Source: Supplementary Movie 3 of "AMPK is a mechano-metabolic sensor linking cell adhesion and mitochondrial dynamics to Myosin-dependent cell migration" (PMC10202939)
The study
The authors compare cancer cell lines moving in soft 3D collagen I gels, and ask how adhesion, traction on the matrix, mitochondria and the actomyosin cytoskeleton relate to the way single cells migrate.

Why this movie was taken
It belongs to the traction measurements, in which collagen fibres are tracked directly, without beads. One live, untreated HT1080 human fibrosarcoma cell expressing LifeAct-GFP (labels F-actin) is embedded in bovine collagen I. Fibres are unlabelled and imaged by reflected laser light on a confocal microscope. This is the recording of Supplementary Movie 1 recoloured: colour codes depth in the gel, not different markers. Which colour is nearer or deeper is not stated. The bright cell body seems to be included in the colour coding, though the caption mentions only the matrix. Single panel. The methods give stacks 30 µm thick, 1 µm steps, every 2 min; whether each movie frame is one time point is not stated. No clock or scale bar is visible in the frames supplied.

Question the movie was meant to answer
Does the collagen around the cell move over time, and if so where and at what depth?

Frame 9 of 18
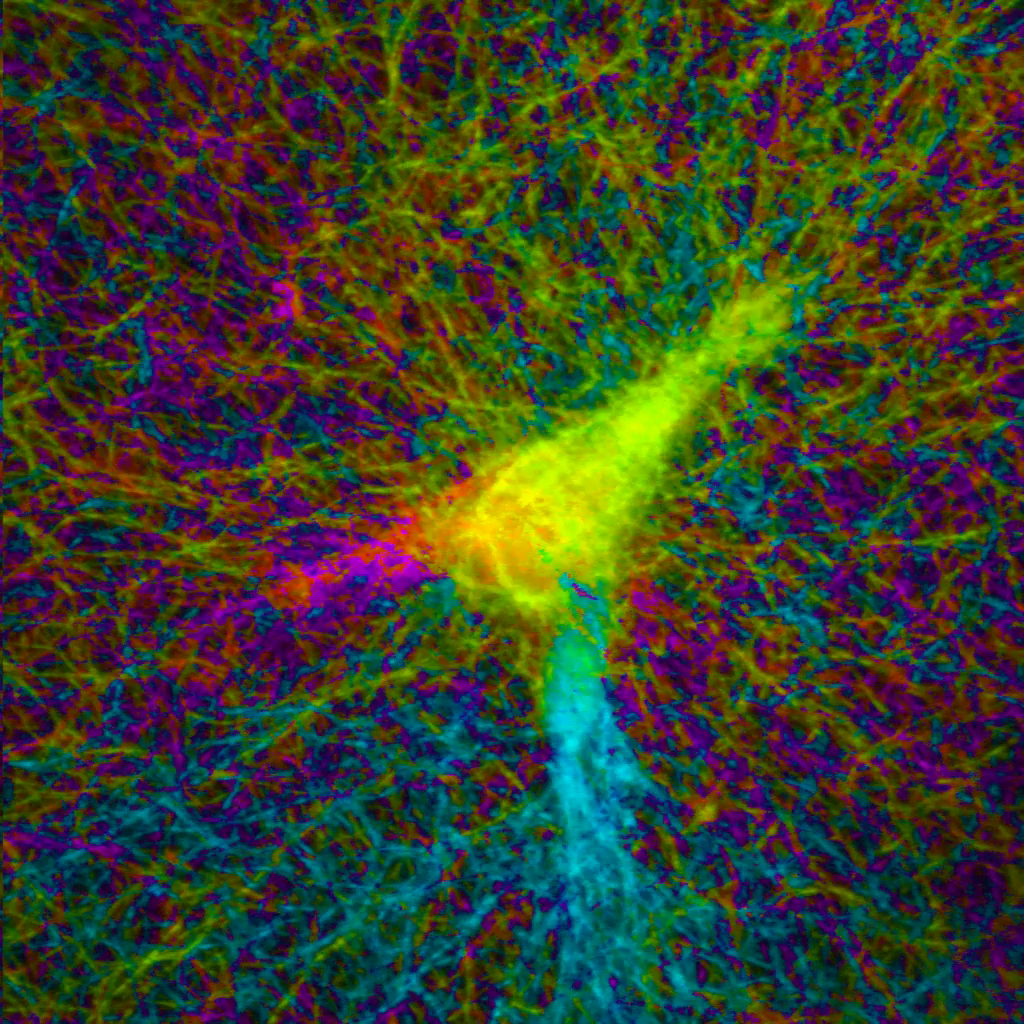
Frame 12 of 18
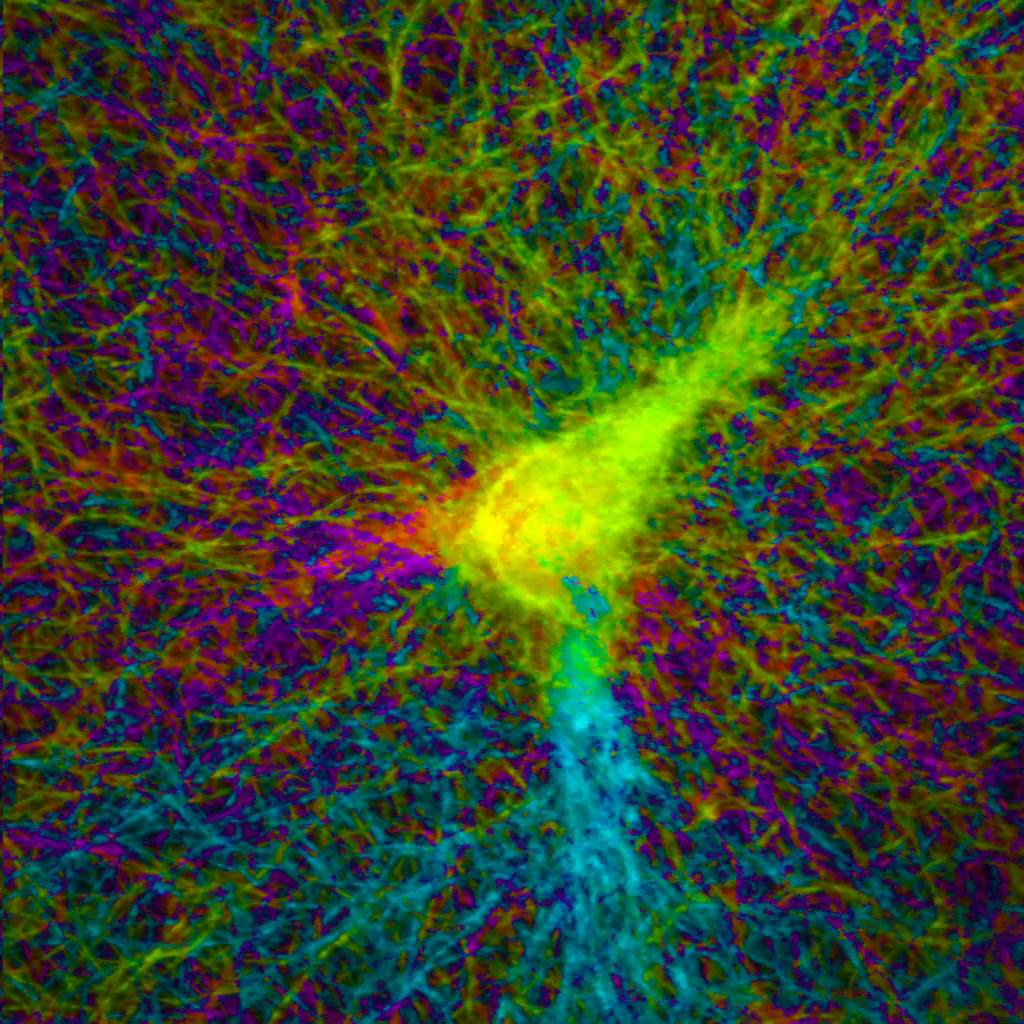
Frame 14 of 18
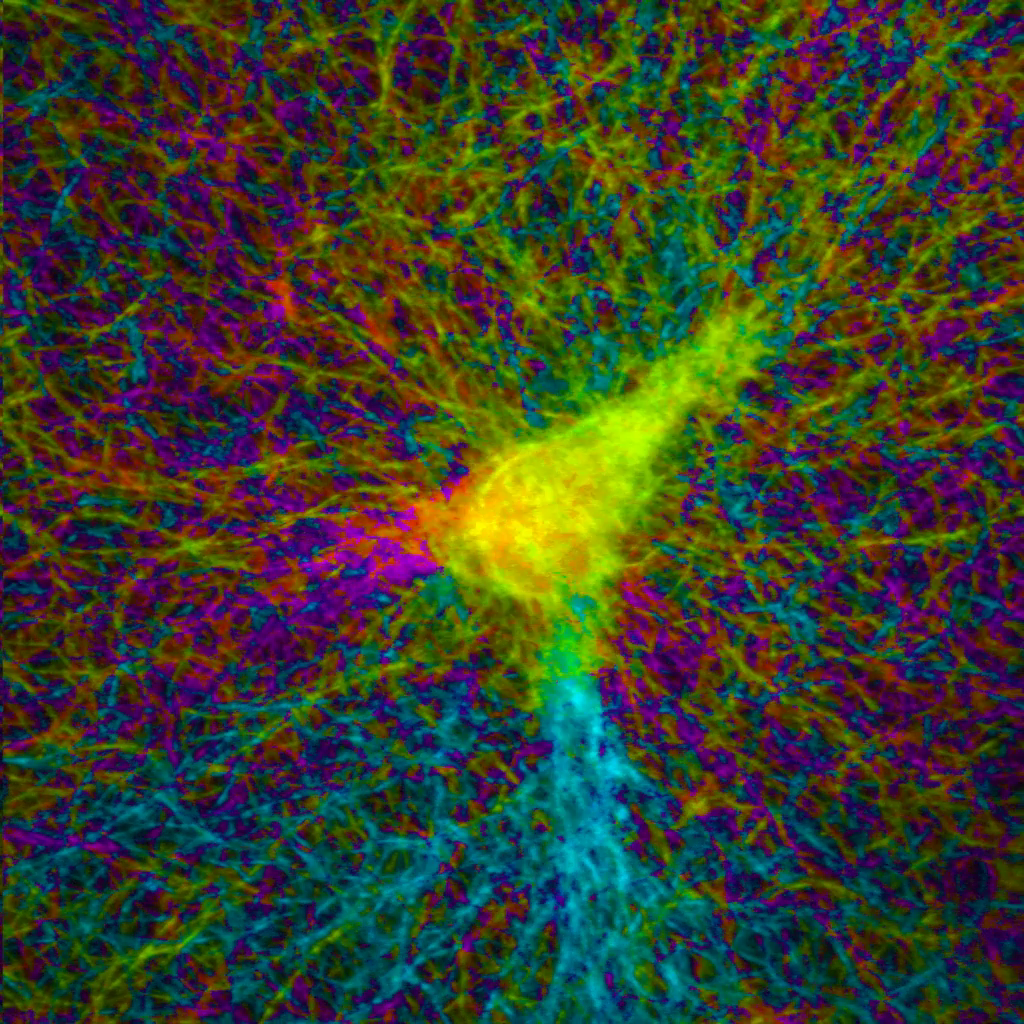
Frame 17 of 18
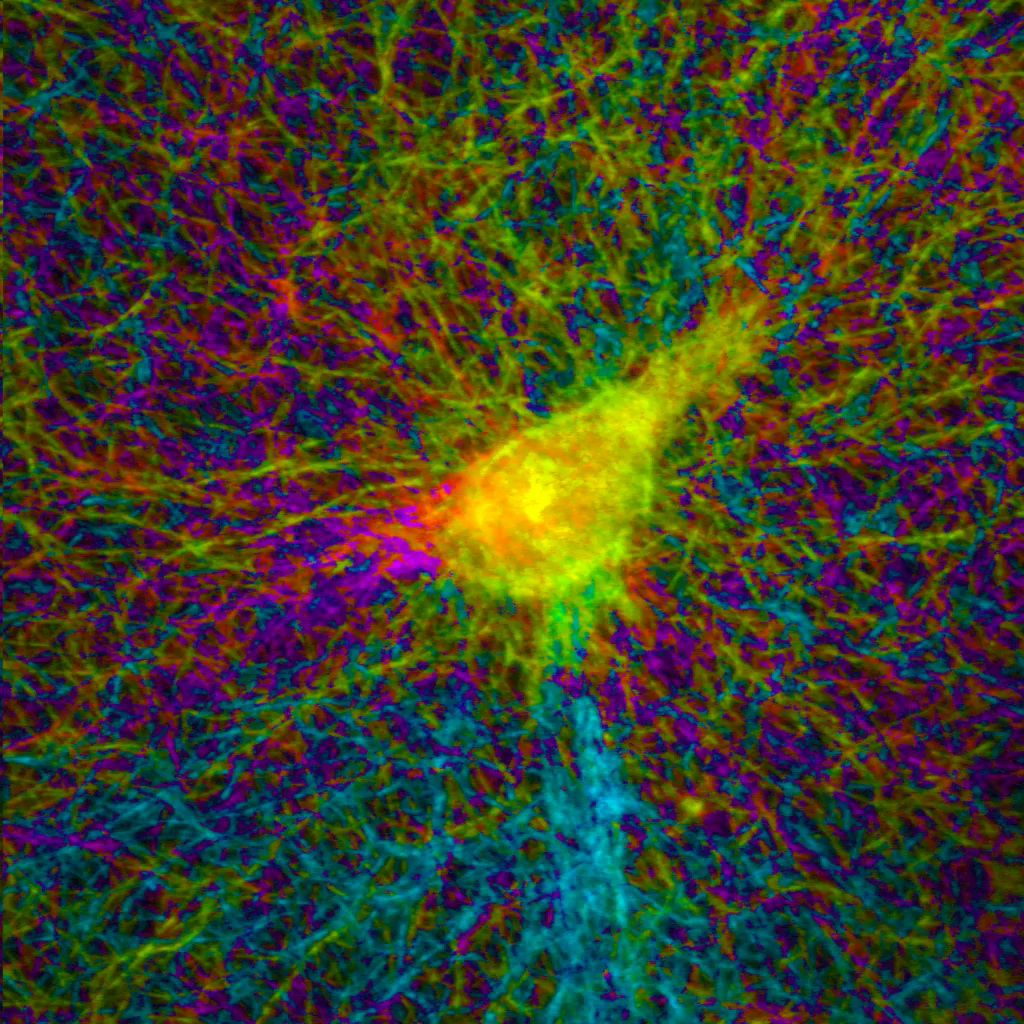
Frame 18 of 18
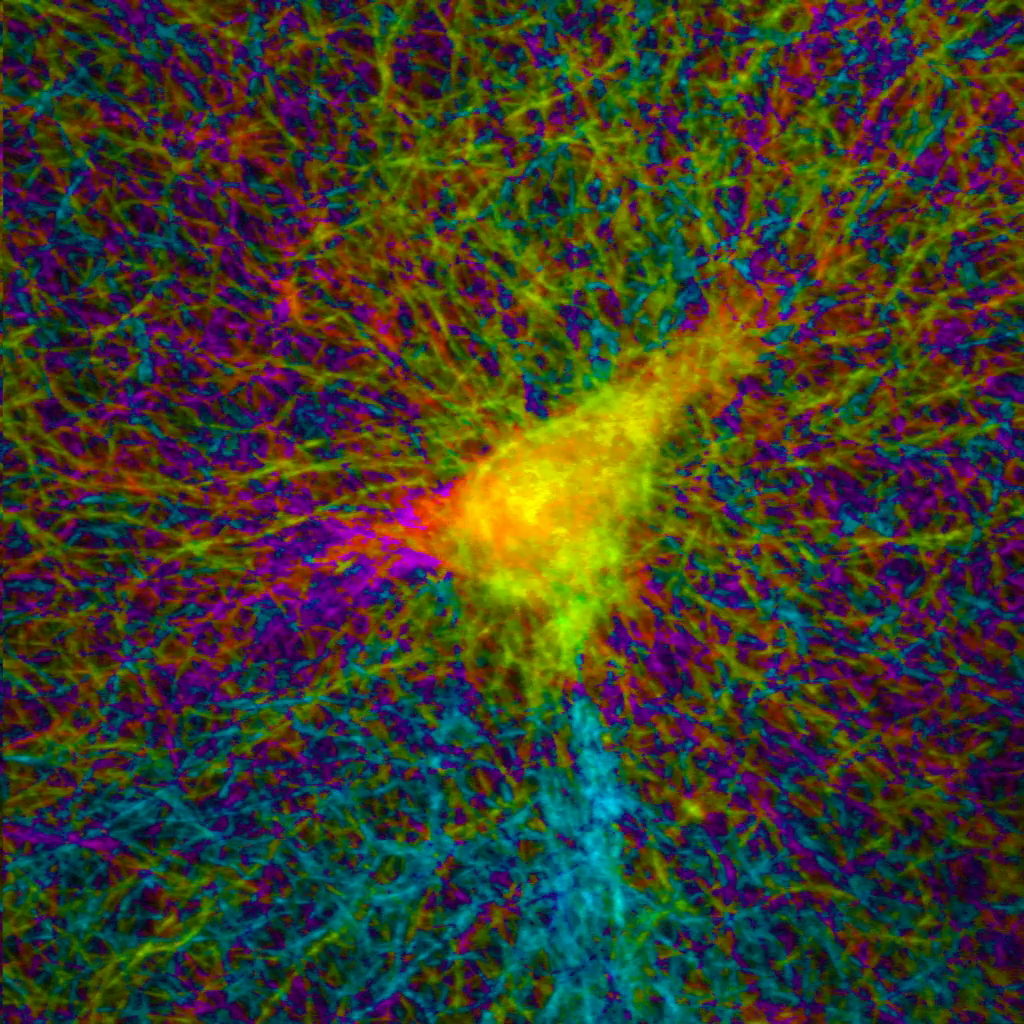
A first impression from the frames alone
A loaded collagen link fails within the fibre bundle, leaving strands on the cell. Seen: the bundle is continuous in frame 15, split into separate parallel strands in frame 16 and crossed by a dim gap in frame 17. Short strands remain on the cell's flank. From my earlier notes, the fan moves away from the cell by about 2.5 µm in total while strands on the cell's side move toward it. Established: collagen I fibres are held together largely by weak, non-covalent contacts that can slip under load. Inference: the weakest part of the traction chain here may have been the matrix, not the integrin adhesion. That would make matrix strength, rather than adhesion turnover, the limit on this traction episode. Slippage, breakage and proteolysis remain open, and the strands left on the cell could be thin membrane tethers.

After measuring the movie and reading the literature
Collagen cable comes apart beyond the cell
In the one cell filmed, a collagen cable under tension thinned for over an hour and then parted roughly 10 µm beyond the bright cell body: the far side sprang away and short strands stayed on the cell, although what those strands are made of was not tested.

What could not be tested comes first: no membrane dye, adhesion marker, raw actin stack, crosslinked gel or protease inhibitor is available, and there is one event in one cell. The cause and the composition of the strands are therefore open.

The event itself is real. A thick bundle joins the cell to a fan of fibres. It is continuous in frame 15, reduced to two strands in frame 16 and crossed by a lasting gap in 17-18. At the breaking level its excess brightness fell from 94 to 46 over fourteen frames, then to 30 and 14. The gap stays brighter than the flanks, so thin connections may survive.

Motion shows the link carried load. The fan sprang 17 and then 13 px away from the cell, about 3.5 µm, against at most 8 px in any earlier step; distant regions agreed to about 1 px. The cell-side piece moved the other way. In the first step the part nearest the cell barely moved while the bundle beyond recoiled, so the opening began some 8-19 µm from the bright outline, not at the cell-bundle junction. Focus loss cannot give opposite motions, and the bundle's depth colour did not jump.

Movie 1 shows F-actin separately. The zone that parted has no LifeAct at any of 17 time points, while both other thin cell arms still show it at the end. That argues against an ordinary actin-filled tail. Movie 2, the authors' vector map, shows the divergence too. All are one recording.

Several measurements go the other way. The parting segment was smooth early on, more like a cell process than the distal bundle, and a GFP speck rode the bundle at first. The place where the stub sits was actin-positive at the start, and the actin edge retreated during the failure. GFP fades and is thresholded. An actin-poor tail or membrane tether therefore stays a strong rival; I put failure within collagen at one half. The reader's conclusion that matrix strength, not adhesion, set the limit is possible but unproven.

The paper's passages I read do not report the event, though its movies show it; its stress model assumes a purely elastic, continuous matrix. The nearest known work, slingshot migration, has recoil after the cell's tail ruptures, leaving actin-rich remnants on the matrix. What remains new is the actin-free place of parting, with strands left on the cell.

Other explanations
1. Actin-poor tail or membrane tether tearing from, or inside, the bundle (about 0.4). For: smooth proximal texture; stub site was actin-positive at the start; actin edge retreats from Movie 1 row 266 to 333, including 307, 314, 333 during failure; GFP speck on the bundle early on. Against: failing zone never LifeAct-positive, even at point 1 when thin arms were 69-74% positive. The green display is thresholded (background exactly 0) and total green area fell from 13,087 to 4,815 px, so weak actin or bare membrane stays possible.

2. Focus loss or z drift (about 0.03). Against: opposite in-plane motions, no hue jump, gap also in the 3D rendering. The stub's hue does shift to that of the cell body.

3. Stage drift (below 0.02). Against: far regions agree to about 1 px SD.

4. Proteolysis as contributor: HT1080 is known to be proteolytic; slow dimming fits it, but also fits fibrils pulling out. Not tested.

5. Simple relaxation of contraction (about 0.05). Against: the cell-side piece moves toward the cell and a gap opens.

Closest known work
Nearest: PMC6414652 (opened at passages), slingshot migration: stretched fibres recoil when the trailing edge fails, also in 3D collagen; HT1080 was among the cell types screened. Same: stored load, sudden recoil. Differs: there the cell's tail ruptures and leaves actin- and paxillin-rich remnants on the matrix. Left as new: a parting zone that was LifeAct-free, with strands left on the cell, in one event.
PMC9098560 (opened at passages): reflection tracking shows collagen relaxing away from the cell after rear detachment; no break inside a bundle in the passages read.
PMC6472805 (opened at passages): plastic damage of collagen by crosslink unbinding; no single bundle failure in the passages read.
PMC5635002 (opened at passages): irreversible collagen bundles, fibre sliding; no snapping in the passages read.
PMC4643399 (search abstract only): matrix architecture controls adhesion retraction.

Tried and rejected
Opposite-side recoil: matrix above the cell moves -8 px in 16->17, but swings of about 6 px occur in earlier steps, so it is not evidence. Cumulative inward drift of the fan (about -15 px) is too error-prone to compare with the 30 px recoil. Texture as a test of collagen versus cell was indecisive and partly against me. Early tracking in the smooth proximal bundle is unreliable (-31 px at step 10). Automatic search for the gap row in Movie 1 failed: it jumped between rows and hit the window edge at point 17, so my earlier figure of 9-12 µm beyond the actin edge is withdrawn; about 11 µm is from the bright outline. Corner phase correlation was noisy.

